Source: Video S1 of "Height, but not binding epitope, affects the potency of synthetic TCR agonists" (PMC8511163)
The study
The authors build TCR ligands from an antibody Fab′ fragment joined to a DNA oligonucleotide, anchor them on a glass-supported lipid bilayer by hybridisation to bilayer-linked DNA, and test how binding epitope and DNA tether length affect mouse T cell activation.

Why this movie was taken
It belongs to the characterisation of the ligands on the bilayer. No cells are mentioned for this recording. The ligand is 2C11 Fab′-DNA (from an anti-CD3ε antibody), labelled with the dye Atto647N and imaged by single-molecule TIRF microscopy (20 ms exposure, high laser power, streaming acquisition). Bright spots are dye signal; ligand density is 0.09 per µm². Cyan lines, not explained in the caption, are probably particle tracks made with TrackMate. Single panel; printed clock runs from 0.000 to 0.725 s. Scale bar 5 µm. The file is matched to Video S1 by file order and spot density; Video S2 is a similar film of another ligand, 17A2.

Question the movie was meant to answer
How do the labelled ligands move on the bilayer, and how does spot brightness compare between spots and over time?

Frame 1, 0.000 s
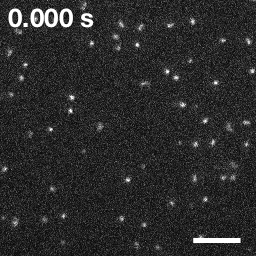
Each ligand here is a 2C11 Fab′, a single-armed antibody fragment against CD3ε, held by base pairing between its DNA tag and a strand anchored in a fluid lipid bilayer on glass. Normally a T cell would land on such a surface and its TCR/CD3 complexes would bind the Fab′. With no cell mentioned here, the movie probes the ligand alone. Because the Fab′ has one binding site, it should engage one CD3ε at a time, but only if ligands sit on the bilayer as separate monomers; clumps could crosslink receptors and confuse any comparison of epitope or tether length. Free ligands should diffuse laterally with their lipid anchors, and a single dye should bleach in one step.

At the start the ligands are sparse and mostly well separated, roughly 50 Atto647N spots where the stated density predicts about 65 in this field, with no large bright aggregates. Some are compact, while others are smeared or elongated, probably because they moved during the 20 ms exposure, although close neighbours could look similar. Such blurring spreads a molecule's light, so the modest spread in peak brightness need not mean different dye numbers. One frame cannot establish mobility or the number of ligands per spot; tracks and brightness over time must do that.

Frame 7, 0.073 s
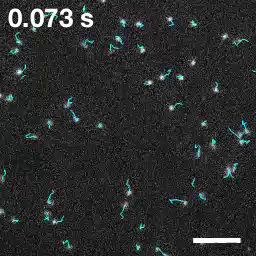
The Fab′ ligands are mobile on the fluid bilayer, as expected for DNA tethers carried by freely diffusing lipid anchors. By the printed clock, many moved about 0.5-1.5 µm in 0.073 s, implying roughly 1-3 µm²/s, a plausible lipid-like rate. That is only a rough value, because the printed ~15 ms steps are shorter than the stated 20 ms exposure. Short bent paths point in all directions, which fits Brownian motion rather than bilayer flow. Some ligands stayed nearly in place, but random walks this short can do that without trapping. This mobility supports motion blur as the cause of the smeared spots.

Several ligands converge toward the right side; nothing yet shows that they bind. One ligand in the upper right nearly vanished, then brightened again close by, probably Atto647N blinking and consistent with one active dye. A few tracks lack a clear spot, so bleaching, blinking or missed linking remain possible.

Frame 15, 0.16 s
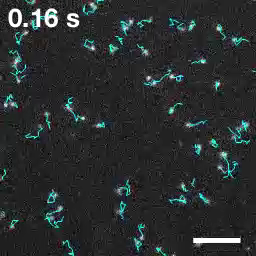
The 2C11 Fab′ ligands keep wandering independently, and close approaches do not visibly make lasting pairs. Two neighbours in the upper middle drifted together until their Atto647N signals overlapped, at about 0.12-0.13 s, and by 0.16 s they were separate again. The lower group at the right has also spread by over 1 µm, while the group above it remains close but resolvable. This suggests chance crossings of monomers, although a crossing can swap track identities and does not count the dyes per spot.

Pauses also look temporary: one ligand in the right half barely moved until about 0.12 s, then travelled roughly 1.5 µm in 0.04 s. Others remain within compact tracks, which free diffusion still allows over this time.

Spot numbers remain similar, so there is no widespread bleaching. One track near the top lost its spot as another appeared nearby, more likely a fast step the tracker failed to link than a bleached dye.

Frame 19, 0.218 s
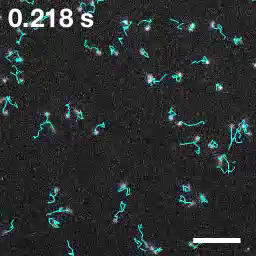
The ligands are still exploring the bilayer by thermal motion, and neighbours keep meeting by chance. In the upper middle, two close Atto647N spots draw together into one brighter spot by 0.218 s. The vertical pair in the lower right group also becomes a single blurred spot from about 0.2 s. Two overlapping monomers would add their light, so a bright spot is not by itself evidence of a clump; whether these separate again will test that.

One ligand in the right half moved about 0.6 µm aside and came back within roughly 30 ms, as expected of undirected diffusion. Two long straight links there, spanning roughly 2 µm, are too fast for the estimated rate and are probably linking errors. A faint spot below the scale bar stayed put, perhaps a dye stuck to the glass.

Near the top, one of two neighbours vanished at about 0.174 s, leaving its track empty. It may have bleached, blinked or moved into its neighbour. Most other ligands still fluoresce.

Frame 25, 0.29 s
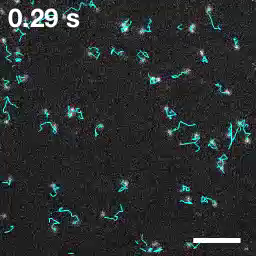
The brightest spot in the upper middle proves to be two ligands passing, not a fixed cluster: by 0.232 s its Atto647N signal had split into two dimmer spots about 1 µm apart. They drifted back together by about 0.276 s and nearly touch at 0.29 s, so neighbours can meet repeatedly, as two-dimensional diffusion favours. Another pair left of centre also closed until its signals overlap. The lower right pair still appears as one spot, so overlap, bleaching or pairing remain possible.

Mobility is unchanged. Two right-half ligands and one in the lower middle each moved about 1.2-1.4 µm in 0.073 s, in different directions. Old track segments are disappearing, so a compact track describes recent motion only. The faint spot below the scale bar shifts by only about 0.2 µm, far less than its mobile neighbours, so it is probably a loosely held dye or ligand rather than one rigidly fixed.

Near the top, the empty track has not regained a spot, but the remaining neighbour now usually gives about one and a half times the light of a typical isolated ligand. That favours overlap over bleaching. Some ligands cross the field edges, but most still fluoresce.

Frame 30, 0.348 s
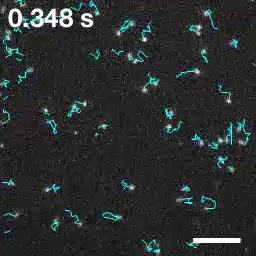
The ligand pairs that had overlapped are coming apart, as expected if monovalent 2C11 Fab′s merely cross paths. The nearly touching pair near the top separates from about 0.334 s and lies about 1.8 µm apart at 0.348 s. A second close pair just below and to its right opens to about 1.4 µm, the pair left of centre is again two spots roughly 1 µm apart, and the merged pair at the right sends one partner about 1.5 µm away. Further right near the top, the signal that had swallowed a neighbour at 0.174 s shows two spots 0.6-0.7 µm apart from 0.334 s, so that earlier loss was probably overlap rather than bleaching. Partners look broadly similar in brightness, fitting one labelled ligand each, though that alone does not count dyes.

One upper-middle ligand stepped about 1.2 µm between neighbouring frames, leaving its track empty before starting a new one. One left-half ligand near the top goes dark by 0.305 s with no obvious replacement nearby. Such abrupt loss suits single-dye bleaching, but blinking remains possible.

Left of centre, a small, sharp spot becomes clear at about 0.319 s and stays put, unlike the blurred mobile ligands; it is probably a stuck dye or ligand.

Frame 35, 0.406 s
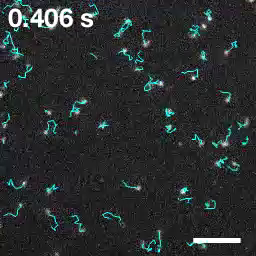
Free diffusion continues, and the ligands' apparent pauses keep ending. A 2C11 Fab′ in the upper right leaves the patch it had been retracing and drifts about 1.3 µm away, while one in the right half jumps roughly 0.8 µm by 0.363 s, then lingers. Such changes of pace suit a random walk better than lasting trapping.

Near the top, the two ligands that had shared one signal since about 0.174 s, parted slightly at 0.334 s and closed again are now clearly separate, about 1.5 µm apart at 0.406 s. A contact lasting roughly 0.2 s can therefore still be reversible.

Two kinds of disappearance need separating. In the upper middle, the lower of two neighbours still fluoresces at 0.392 s but is gone at 0.406 s, with no brightening of its partner. One dark frame fits a blink as well as bleaching. By contrast, a ligand in the lower right leaves an empty track as its neighbour becomes a bright spot, so those two have probably overlapped. The close pair in the group above also converges into one signal.

The sharp spot left of centre remains fixed, strengthening the stuck-dye or stuck-ligand reading.

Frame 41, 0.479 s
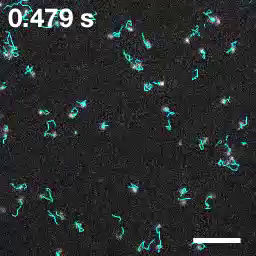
The ligands keep diffusing, and several losses prove brief, so dye blinking and overlap explain more of them than bleaching does. In the upper middle, the ligand that was dark at 0.406 s is back between its old place and its partner by 0.421 s. In the right half, a 2C11 Fab′ that had been bright is almost dark at 0.435 s, returns by 0.45 s and is dark again at 0.479 s; such flicker suits one blinking Atto647N dye, with no neighbour close enough to hide it. Nearby, the lower of two ligands moves toward its partner by 0.435 s, and only one spot remains from about 0.46 s without clear brightening, so overlap and bleaching both fit. The overlap suspected in the lower right appears to split: at 0.479 s one signal lies about 1 µm below another.

New encounters continue: an upper-middle ligand travels roughly 1.5-2 µm into a neighbour, and a pair at upper right now overlaps.

A dim spot right of centre has stayed in place since the start, whereas the sharp one left of centre was absent at first and has been fixed only since about 0.26 s. Both are probably stuck dyes or ligands, a small immobile minority. The weakly held spot below the scale bar has gone dark by 0.45 s.

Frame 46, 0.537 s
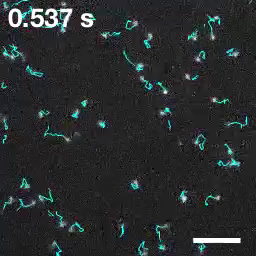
The dyes and the bilayer are now separating blinks from true losses. In the right half, the 2C11 Fab′ that was missing at 0.479 s returns faintly beside its empty track at 0.493 s and is bright by 0.508 s, so Atto647N most likely blinked while the ligand stayed on the bilayer. By contrast, the nearby partner lost around 0.45 s has not reappeared, so bleaching or overlap remains open for it.

The ligands keep crossing reversibly. The overlapped upper-right pair resolves by about 0.508 s and lies roughly 2.3 µm apart at 0.537 s, while the two lower-right neighbours converge again into one brighter, elongated spot. Its total light is about 1.7 times that of a typical isolated ligand, close to what two overlapping single-dye ligands should give. The upper-middle encounter has not split, and at 0.522 s it gives about twice the light of an isolated ligand.

Free diffusion continues: one ligand left of centre and one near the right edge each move about 1.5 µm, in opposite directions. Next to the former, the fixed sharp spot looks dimmer and more diffuse from 0.508 s but stays within about 0.2 µm of the same place, so it has probably dimmed rather than come loose.

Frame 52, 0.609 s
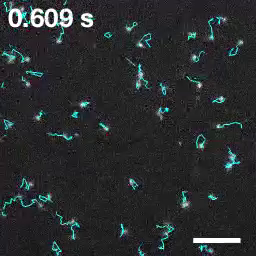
The 2C11 Fab′ ligands continue to meet and part, more like independent monomers than stable clusters. In the lower right, the merged Atto647N signal stretches at 0.58-0.595 s, probably as its two ligands drift apart, but by 0.609 s they lie only about 0.5 µm apart and still look like one elongated spot. Together they give about 1.7 times the light of a typical isolated ligand, so both dyes are probably still active. In the upper middle, one ligand moves down to within about 1 µm of another, starting a new encounter.

Mobility has not slowed: a ligand at upper right moves about 1.5 µm toward the lower right, and another there moves 1.3 µm upward.

Dye loss is becoming more noticeable. Near the top, an isolated ligand dims at 0.566 s and is gone by 0.58 s, with no neighbour close enough to hide it. Bleaching is likely, although the earlier blink shows that about 0.03 s of darkness cannot settle it. One of a close pair left of centre also leaves its track empty as the pair forms a two-lobed signal at 0.595 s, so overlap is likely.

The dim signal left of centre persists in the same place, as expected of a stuck dye or ligand.

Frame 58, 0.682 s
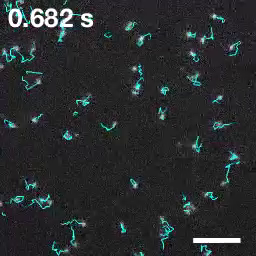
The newest encounters between 2C11 Fab′ ligands end, again favouring chance crossings of independent monomers over stable pairing. In the upper middle, the two close ligands part by 0.653 s and lie about 2.5 µm apart at 0.682 s, with roughly similar Atto647N brightness at 0.667 s. The right-side pair also opens from about 1 to 3 µm as one partner moves steadily downward.

Mobility is unchanged: two ligands at far left and one at upper right each shift 1-1.6 µm in different directions. Near the right edge, a ligand that had just made a long run now lingers, the uneven pace expected of a random walk.

The isolated ligand near the top has now been dark for about 0.1 s, longer than the earlier blink, so bleaching looks more likely. Left of centre, the merged signal resolves at 0.653 s into two spots about 1 µm apart, beside the surviving partner rather than on the empty track. The missing partner had therefore most likely moved and overlapped, not bleached. The dim spots left and right of centre stay put, still probably stuck dyes or ligands.

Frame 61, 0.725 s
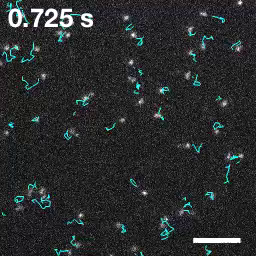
The ligands end the recording as they began, diffusing independently, and merged Atto647N signals now come apart. In the upper middle, a bright spot seen at 0.696 s is two by 0.711 s, about 2.5 µm apart at 0.725 s. With the neighbour above, three ligands now occupy the area of the earlier encounters; which had been paired with which cannot be told, because partners may have been exchanged during the crossings. The lower-right pair is also plainly two spots again, 1.1-1.3 µm apart, with similar light at 0.711 s. Near the right edge, the upper partner of the recently opened pair resolves into two spots about 1.3 µm apart, so it was probably two overlapping ligands. The partner that had moved downward is lost by 0.711 s, through bleaching or a blink.

Mobility persists: ligands in the lower middle and at upper right each move about 1.2 µm in 0.043 s. The isolated ligand near the top stays dark after about 0.15 s, strengthening the bleaching reading. Still, nearly 50 spots remain, with arrivals at the edges probably offsetting some losses.

Overall, the 2C11 Fab′s behave like mobile, mostly monomeric ligands, although dye number per spot would need measured brightness distributions.

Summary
Each 2C11 Fab′ hangs by a DNA duplex from anchored DNA in a fluid bilayer, so the anchor's diffusion in the membrane carries the ligand sideways. From 0 to 0.725 s the ligands wandered in all directions without slowing or drifting together. Their mean squared displacement grew in proportion to time, giving about 2.7 µm²/s by the printed clock, or about 2 µm²/s if frames were really 20 ms apart. A lipid dye in another supported bilayer diffused at about 2-3 µm²/s [PMC4704007]. Neighbours met and usually parted: an upper-middle pair crossed at about 0.12-0.13 s, merged again at 0.218 s and split by 0.232 s; an upper-right pair resolved by 0.508 s; and a lower-right pair met and parted repeatedly, ending about 1.1 µm apart. Atto647N signals also went dark: one right-half ligand flickered at 0.435 s, disappeared at 0.479 s and returned from 0.493 s, so it blinked, while one near the top stayed dark from 0.58 s and probably bleached. Roughly 50 spots remained. The ligands behave as mobile, mostly separate molecules, which is what a monovalent ligand should be before it meets a TCR, though no cell tested binding here.

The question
The movie answers partly. Motion is clear: most ligands diffuse freely, with a typical displacement of 0.5-1 µm in 0.073 s. The rate is approximate, because printed steps (about 15 ms) are shorter than the stated exposure and fast steps were sometimes mislinked. Brightness is less settled. Spots vary modestly, partly through motion blur, and no large bright aggregates appear (0.000, 0.725 s). The brightest signals often split into dimmer spots (0.232, 0.711 s), and merged signals carry about 1.4-2 times the light of an isolated ligand, roughly as expected if each partner has one dye. Individual signals vanish abruptly, without widespread loss. In a companion film, probably of 17A2, ligands move about as far per frame, and visible spots fall from about 35 to 11 over some 300 distinct frames. At that rate, losing a fifth of the dyes here would be expected, if the illumination was similar. All this favours monomers, but dye number needs intensity distributions and bleaching steps from the raw images.

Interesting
1. A few faint spots stay nearly fixed among mobile ligands. The one right of centre was there from the start; the one left of centre appeared during the film and was fixed from about 0.26 s; a third, below the scale bar, shifted about 0.2 µm and went dark by 0.45 s. They could be dye or ligand stuck to glass or at bilayer defects; immobile ligands might resist TCR pulling differently. Low mobility is fairly sure, its cause is not. Test: image bilayers lacking anchor DNA, or lacking ligand.

2. Some overlaps last: near the top, two ligands shared one signal from about 0.174 s, parted slightly at 0.334 s and were clearly separate only by 0.406 s. An upper-middle encounter begun by 0.479 s was also unresolved at 0.537 s. This could be repeated chance meeting, swapped identities or weak association. Chance is likelier, because the partners do separate; confidence in association is low. Test: two-colour ligands, comparing co-diffusion times with simulated random walkers.

3. Ligands went dark briefly and recovered (one upper-middle ligand at 0.406 s, one right-half ligand at 0.479 s). Atto647N blinking is likely, so counting spots may miss ligands; the roughly 50 spots seen against about 65 expected could partly reflect this, though dim spots, overlaps and sampling also matter. Test: longer recordings at several laser powers, with and without an oxygen scavenger and triplet quencher.

